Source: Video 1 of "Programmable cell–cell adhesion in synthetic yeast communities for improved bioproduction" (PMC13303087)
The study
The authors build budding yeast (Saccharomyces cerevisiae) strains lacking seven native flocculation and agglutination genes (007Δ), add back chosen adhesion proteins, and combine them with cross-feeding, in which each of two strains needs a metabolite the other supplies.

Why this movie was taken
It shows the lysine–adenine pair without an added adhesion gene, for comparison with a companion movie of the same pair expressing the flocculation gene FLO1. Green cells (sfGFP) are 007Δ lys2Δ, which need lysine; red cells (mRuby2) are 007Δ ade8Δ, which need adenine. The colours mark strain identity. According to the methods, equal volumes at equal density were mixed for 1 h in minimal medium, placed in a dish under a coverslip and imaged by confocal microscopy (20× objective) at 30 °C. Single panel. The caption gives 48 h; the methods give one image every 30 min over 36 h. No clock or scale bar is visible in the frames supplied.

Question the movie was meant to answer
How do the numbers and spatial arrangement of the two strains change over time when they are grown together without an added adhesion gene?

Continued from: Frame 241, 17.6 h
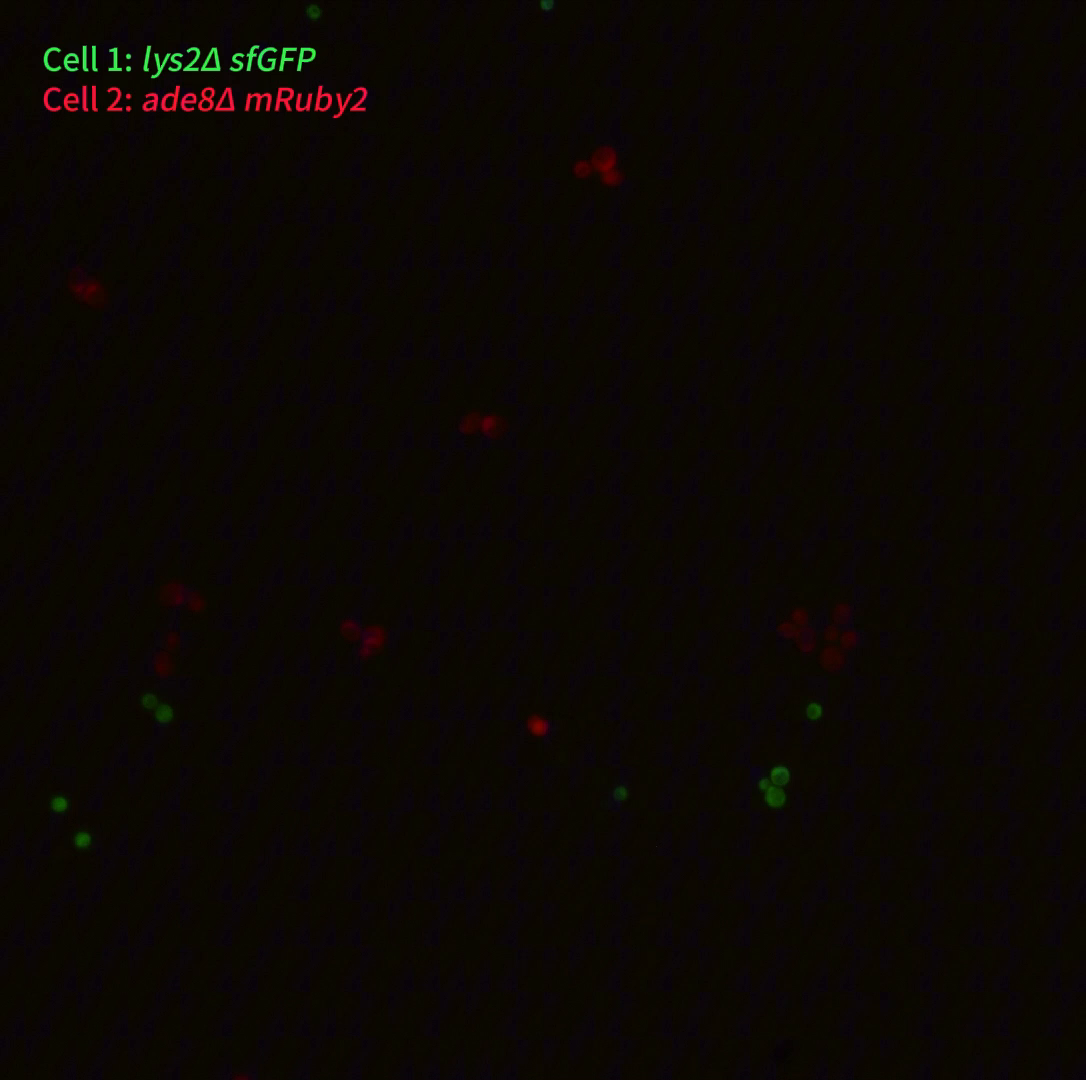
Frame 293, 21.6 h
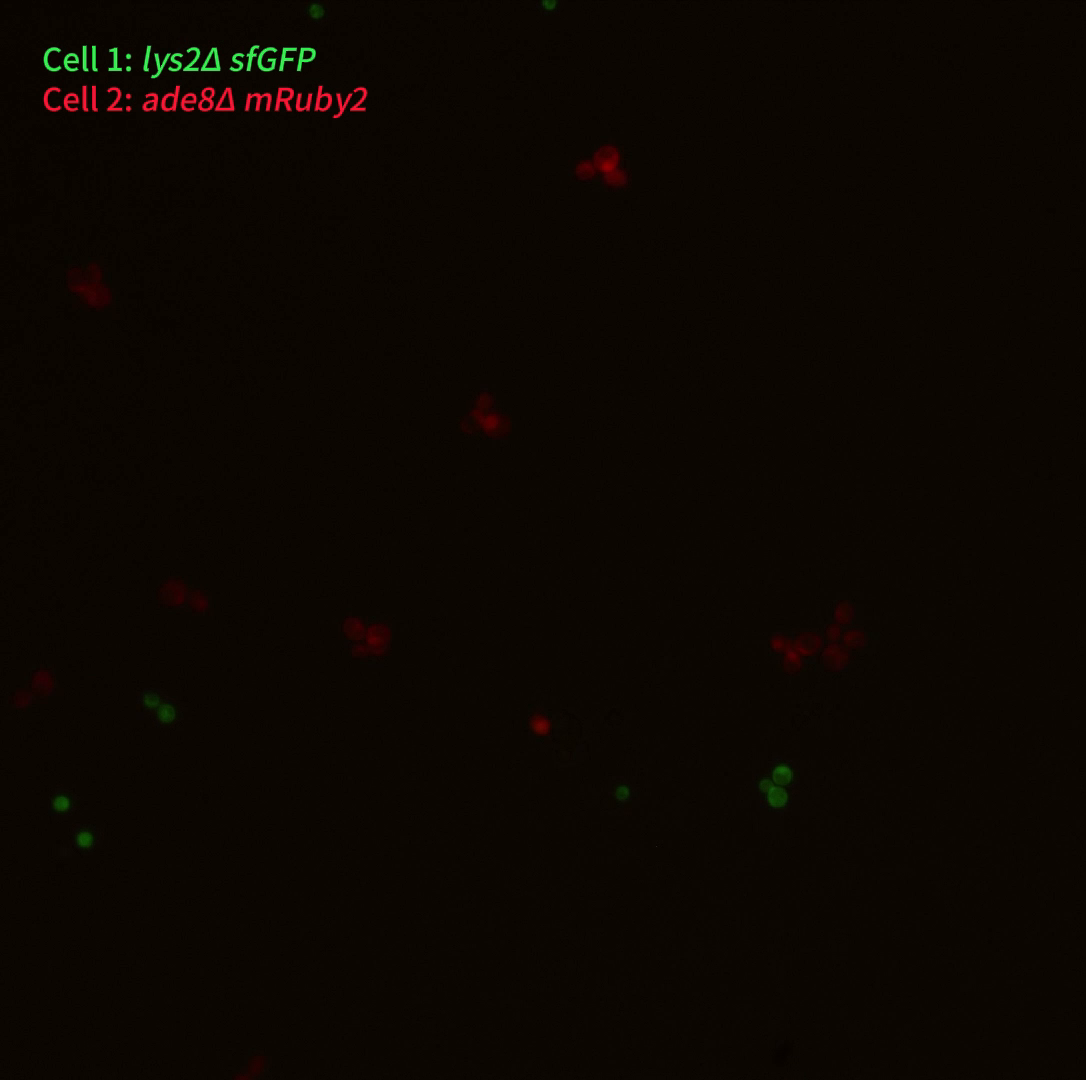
The two strains keep diverging: ade8Δ cells still bud slowly while lys2Δ cells neither bud nor persist fully. A central ade8Δ pair starts new buds around 18.9 h and reaches about four bodies, and another small ade8Δ group expands similarly. Elsewhere ade8Δ daughters mainly enlarge, so the purine supply still seems sufficient for some growth but uneven or limiting.

The single lys2Δ cell nearest the large ade8Δ cluster loses its sfGFP completely between 17.9 and 18.4 h. A faint, dark-edged body stays at its place, so the cell probably lysed there after prolonged lysine starvation and did not float away. Its nearness to many ade8Δ cells brought no visible growth, so any lysine they release is probably too little or too diluted. The lys2Δ trio keeps all three cells, without a new bud.

The ade8Δ pair that had approached a lys2Δ pair drifts several cell widths past it, and half of the large cluster swings as a unit late on. Without an adhesin, partner proximity is transient, though some sister cells still move together.

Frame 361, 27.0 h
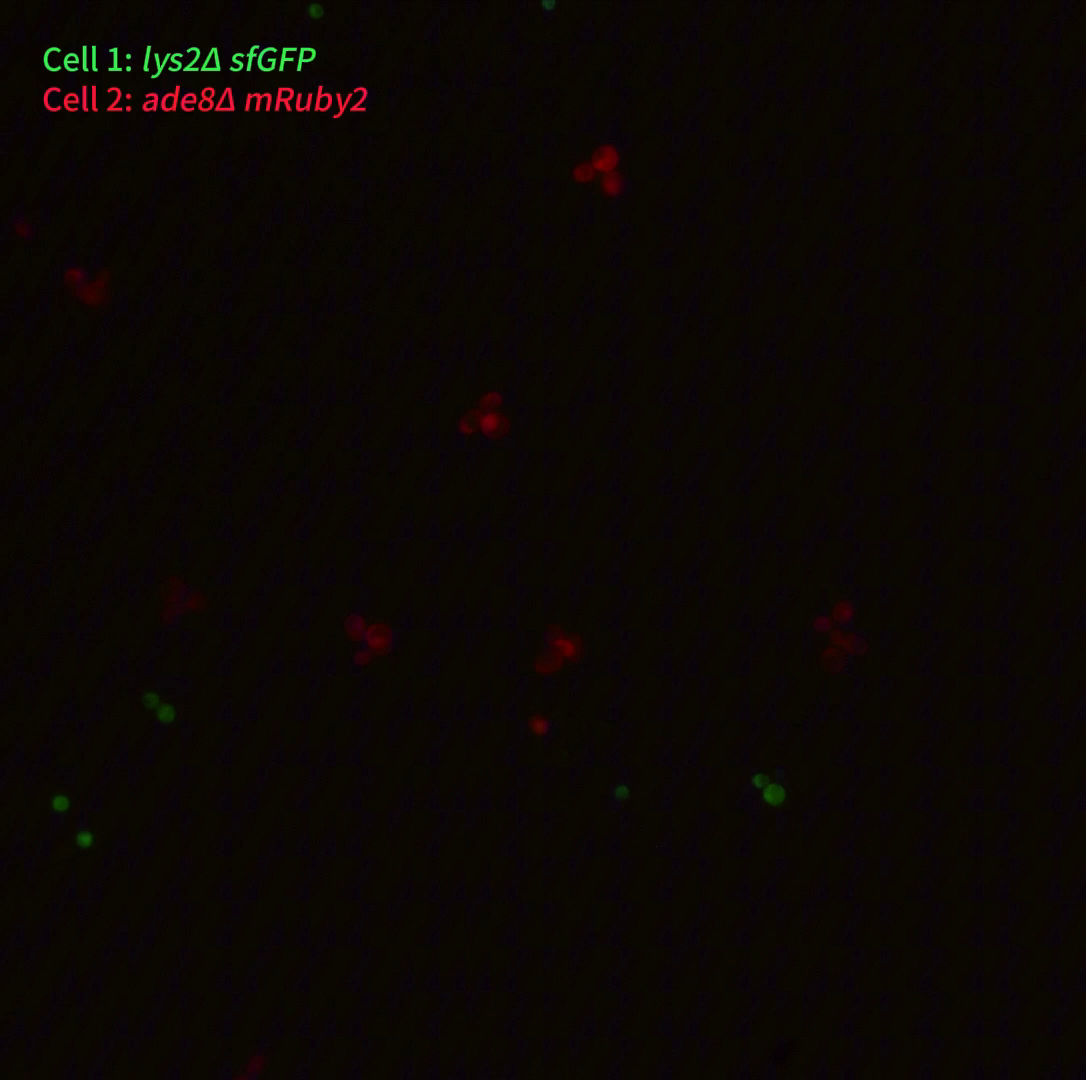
The ade8Δ strain keeps growing slowly while its family groups scatter, and the lys2Δ strain loses another fluorescent cell without any clear division. Half of the large ade8Δ cluster first swings against its sister group, separates by 23.7 h, then turns and drifts more than ten cell widths to near the bright, unbudded ade8Δ cell. About four bodies travel together, so mother–bud or unresolved division-site links probably hold them, while weak fluid flow probably carries them.

Buds in the central ade8Δ group enlarge, and a pair near the lys2Δ doublet appears to gain a third body. Growth this slow still fits limited purine supply.

In the lys2Δ trio, one large cell loses its sfGFP between 24.3 and 24.6 h, while its two companions remain with only a slight shift. A faint body stays at its site to the end of this interval, so membrane failure and leakage, probably after prolonged lysine starvation, explain the loss better than detachment. Any purines it released have no identifiable effect yet.

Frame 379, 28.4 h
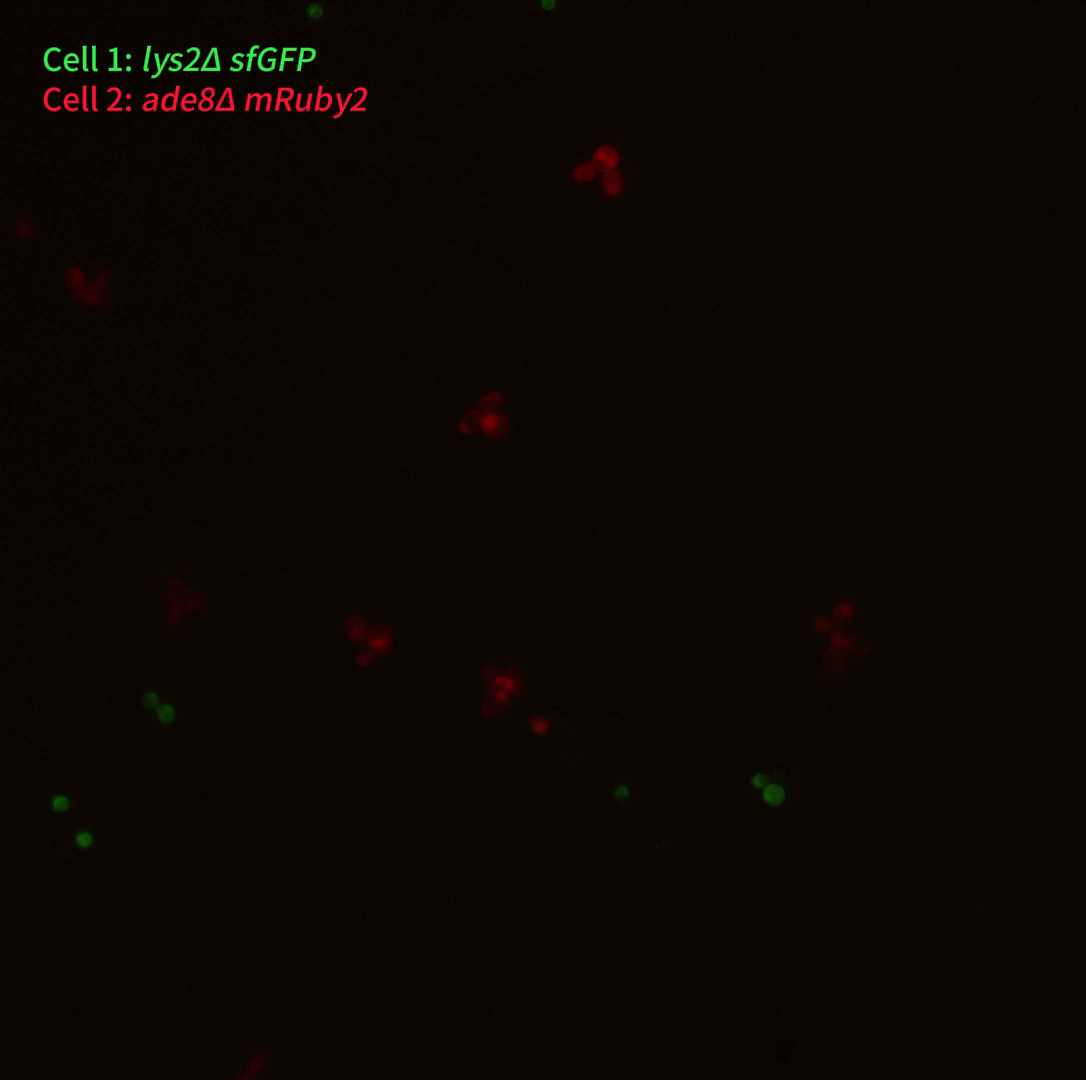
The scattered ade8Δ family group keeps wandering while both populations stay almost constant in size. The group moves about three cell widths and turns in steps, passing around the bright ade8Δ cell, yet its four or so bodies stay together. This supports unresolved division-site or mother–bud links rather than general stickiness, since it does not attach to its neighbour. The bright cell and the other groups hold still, so any flow carrying the group must be local, or the other cells must be held more firmly to the surface.

Growth is at most slight: a daughter in the central ade8Δ group looks a little fuller, its mRuby2 forming a rim around a dark interior that is probably a large vacuole. No new bud is clear, but under an hour and a half is too short to call arrest in cells dividing this slowly.

All nine visible lys2Δ cells keep their places and their sfGFP without budding, consistent with continued lysine limitation and with no further loss.

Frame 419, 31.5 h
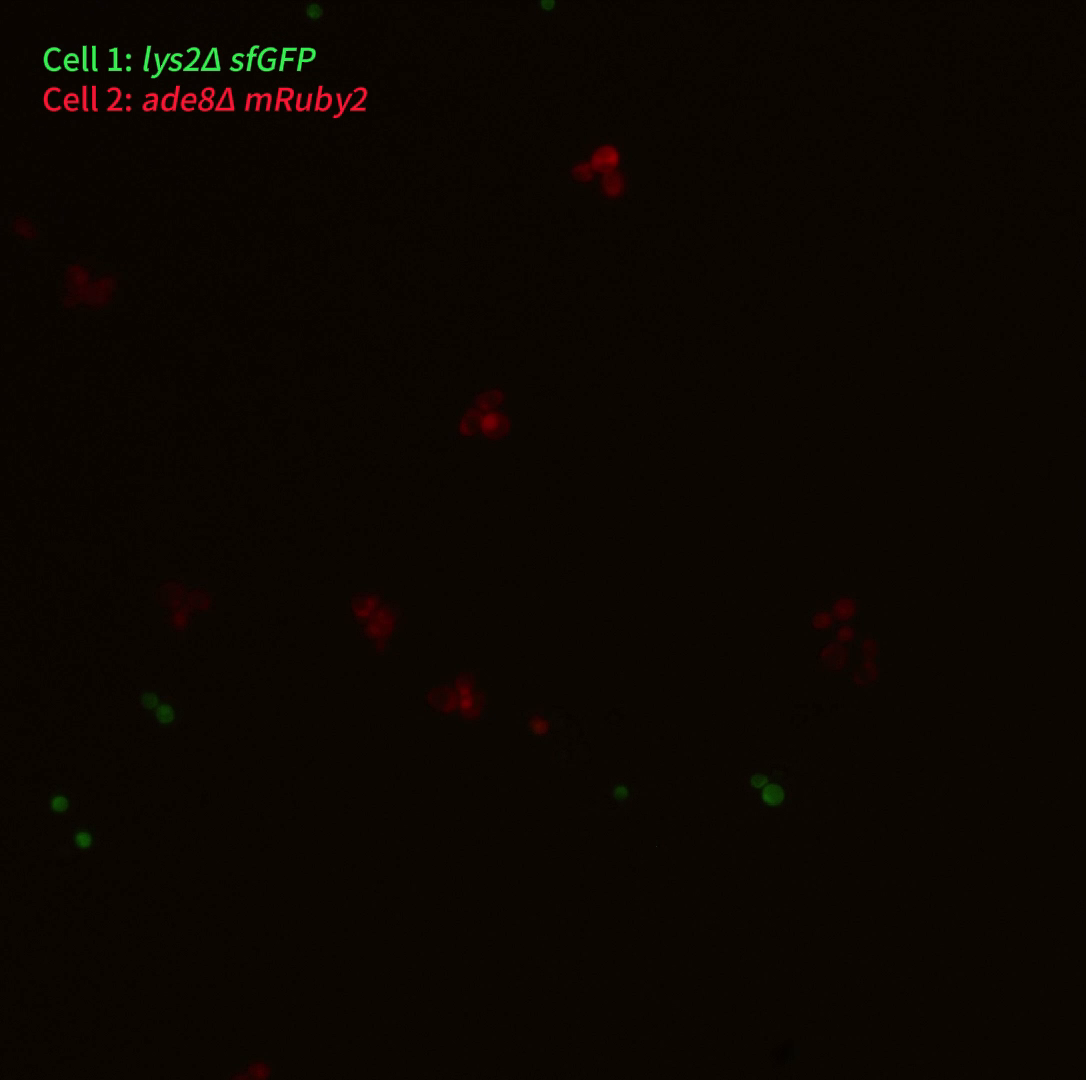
The ade8Δ strain spreads through breakup of a family group more than through new births. Between 31.0 and 31.5 h, the ade8Δ cluster nearest the lys2Δ pair left from the trio opens abruptly, and about three small, faint mRuby2 bodies swing away from the rest. About seven bodies can now be told apart where about five showed before. Some were probably hidden in the pile, since half an hour is too short for that many births. Without an adhesin, little seems to hold progeny once their division-site links loosen.

The wandering ade8Δ group moves about two cell widths from the bright cell, mostly before 29.4 h, then settles; another small group pivots near 31.0 h and may carry a further bud. Bodies in the central group look slightly fuller, consistent with slow, purine-limited growth.

All nine lys2Δ cells stay in place, fluorescent and unbudded. Nearby ade8Δ families still bring them no visible growth, so lysine probably remains limiting, although fluorescence alone does not prove viability.

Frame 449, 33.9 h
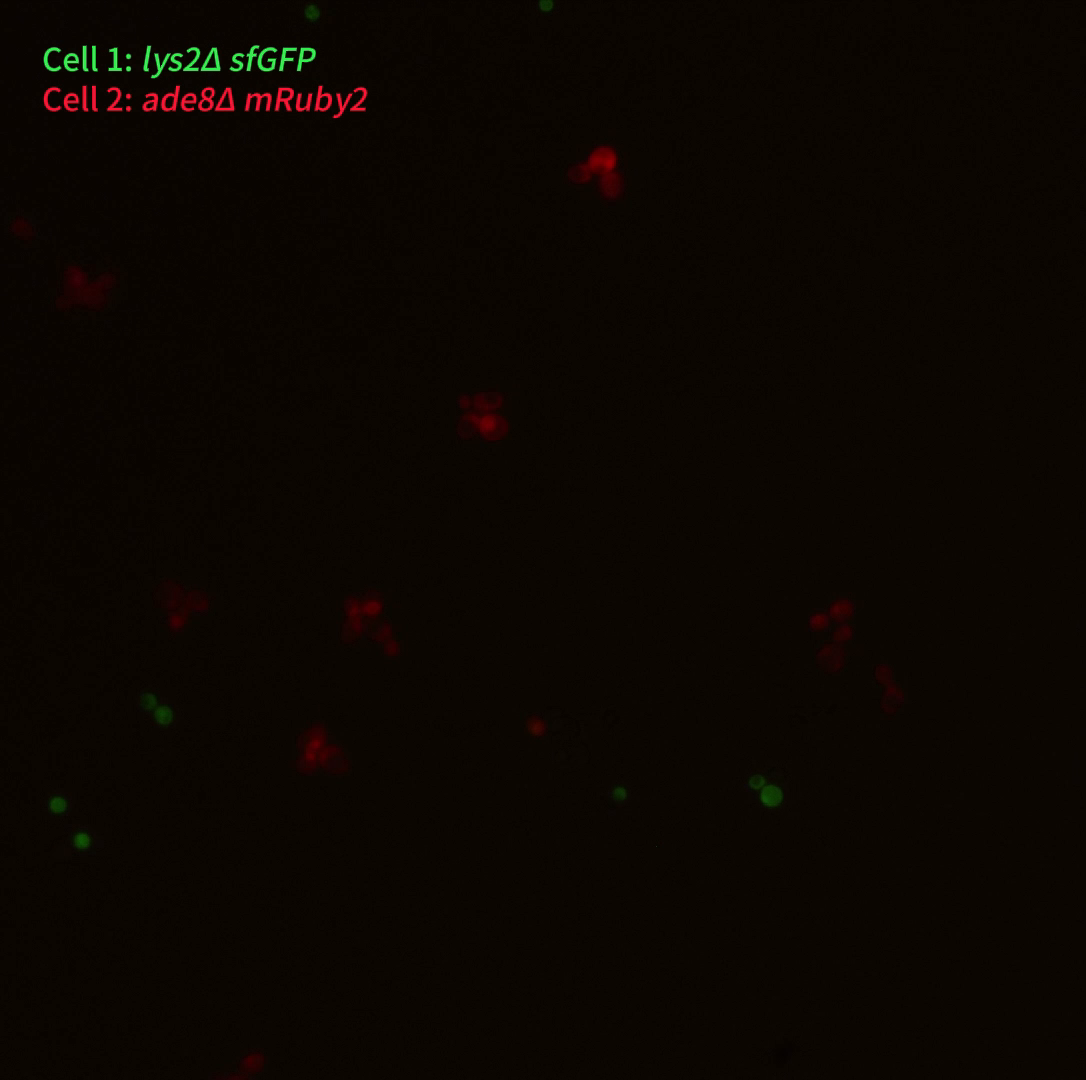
The ade8Δ families keep dispersing, and even contact within one strain does not hold. The wandering group, which had seemed to settle, moves again: it brushes against another ade8Δ family around 32.3–32.7 h, then turns and drifts away, ending about seven cell widths from where it began. Passing contact without capture is what cells lacking adhesins should do. Its own bodies stay together, again pointing to incomplete mother–daughter separation.

Family links also loosen elsewhere. The three faint bodies that swung out earlier now drift clear of their relatives as a unit. In the family that was brushed, two bodies splay away only between 33.5 and 33.9 h, about an hour after the contact, so the collision is not an obvious cause.

Growth is slight: a small body beside the central ade8Δ group may be a new bud. All nine lys2Δ cells remain fluorescent and unbudded. A clearer dark interior in one small cell is probably a vacuole, consistent with prolonged starvation, though a focus change could also reveal it.

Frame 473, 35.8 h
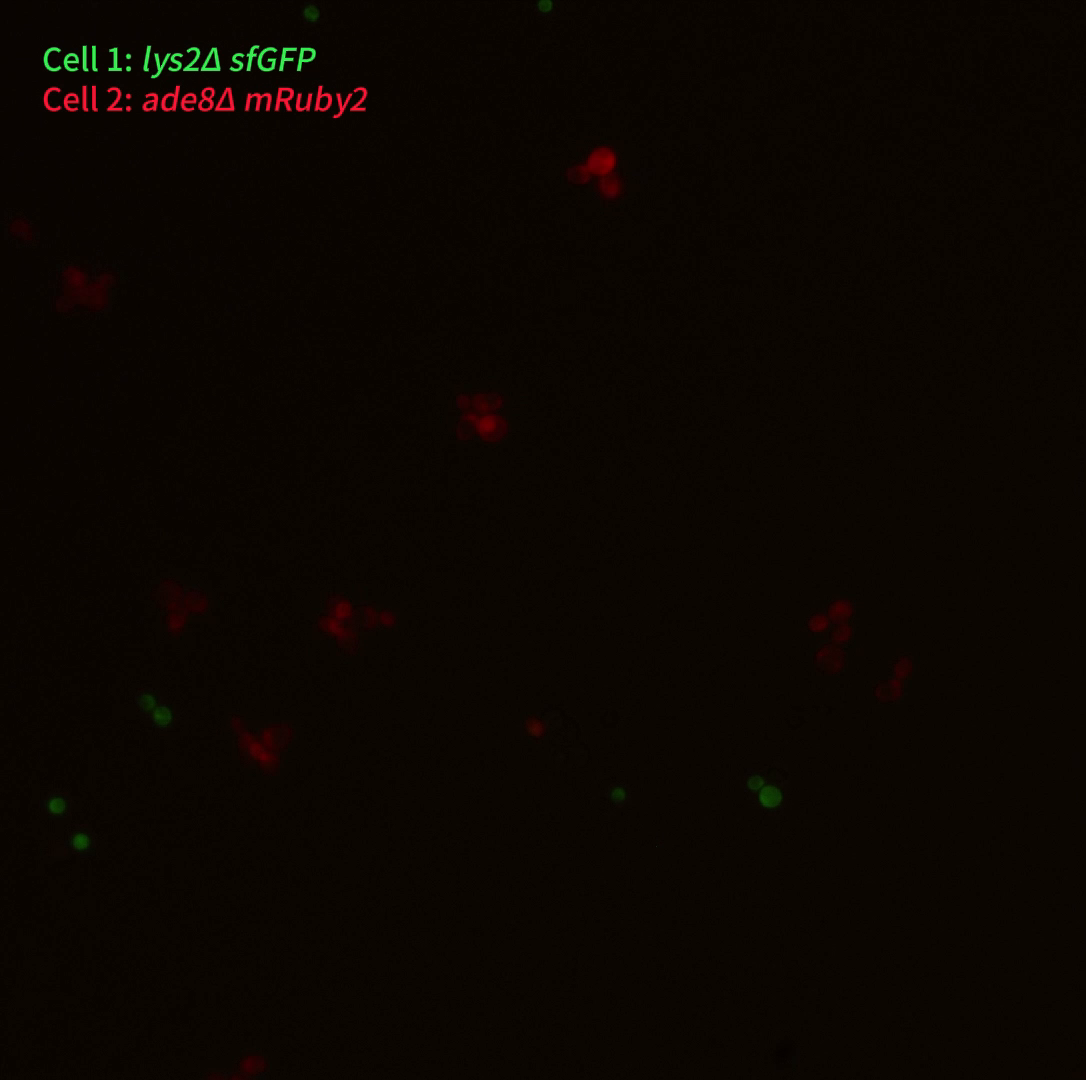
The ade8Δ families are rearranging without clear births, again showing that their positions are only loosely held. The wandering group shifts about three cell widths toward a lys2Δ pair and unfolds into a more open shape, still several widths short of contact. It moves between 34.2 and 34.5 h and again between 34.8 and 35.1 h, just when the family it brushed earlier pivots and then swings partly back. This shared timing suggests local fluid motion rather than growth. The two splayed bodies swing with that family, so they are probably still linked to it. The three separated bodies also turn as a unit.

All nine lys2Δ cells remain fluorescent, unmoved and unbudded, against roughly forty ade8Δ bodies, so lysine still appears limiting. The small lys2Δ cell's dark interior is less distinct again, so the earlier clearing more likely reflected focus or vacuole position than progressive starvation.

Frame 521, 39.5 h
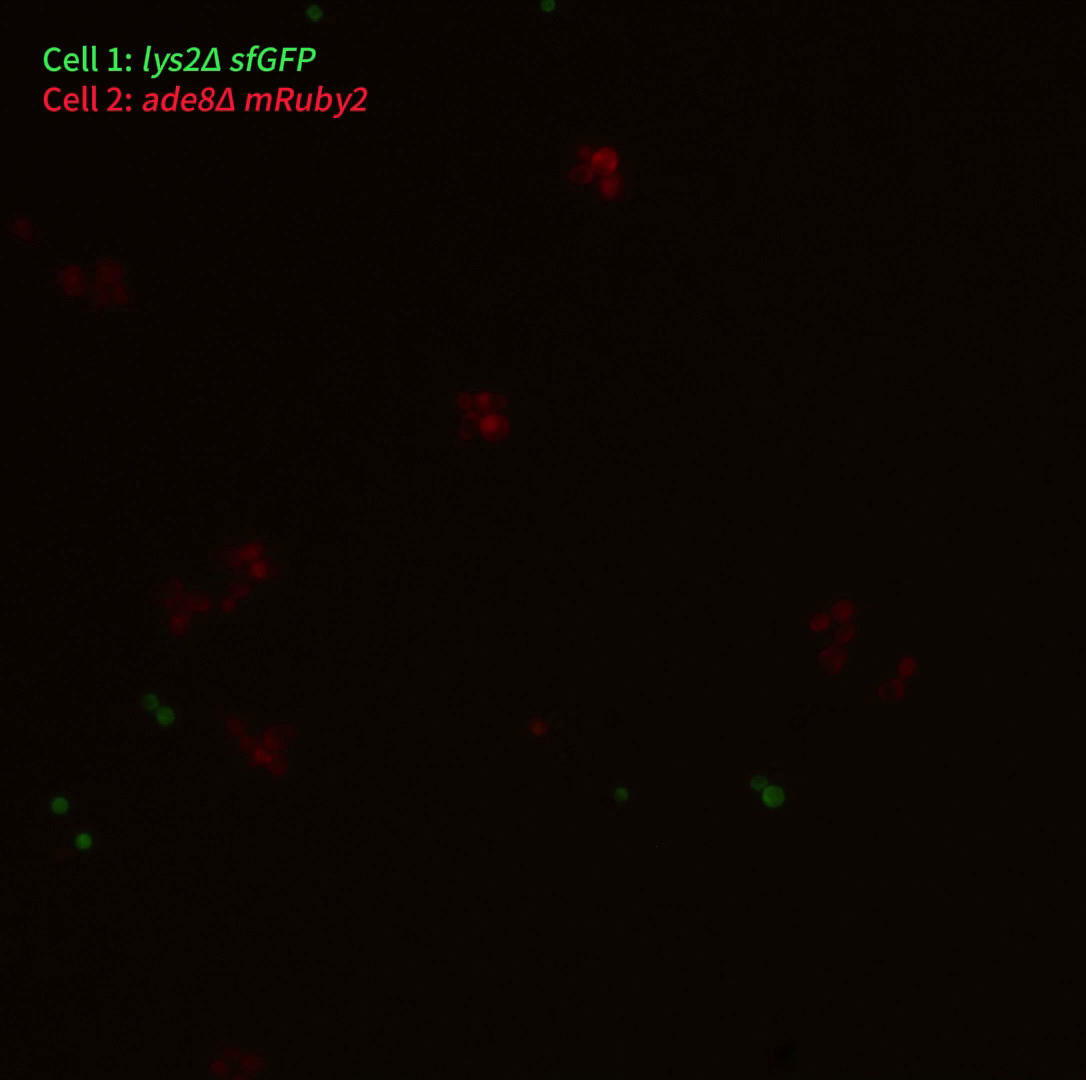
The ade8Δ families keep shifting and loosening, and growth is again slight. The family with two splayed bodies leaves its place, first toward the earlier wanderer by 36.4 h, then away by 37.6 h. It ends about five cell widths from its start and roughly one cell width from another ade8Δ family. Its two-body arm swings repeatedly to different sides of the group but never detaches, which supports the reading of retained mother–daughter links carried passively by flow. The earlier wanderer now barely moves, so the flow is local or cells catch on the surface intermittently.

Another ade8Δ family opens into two groups between 38.9 and 39.5 h, too abruptly for growth, so links within it probably loosened. The uppermost ade8Δ family shows a fourth body beside its large mother, either a new bud or a daughter tilted into view.

All nine lys2Δ cells remain fluorescent, in place and unbudded, consistent with continued lysine limitation.

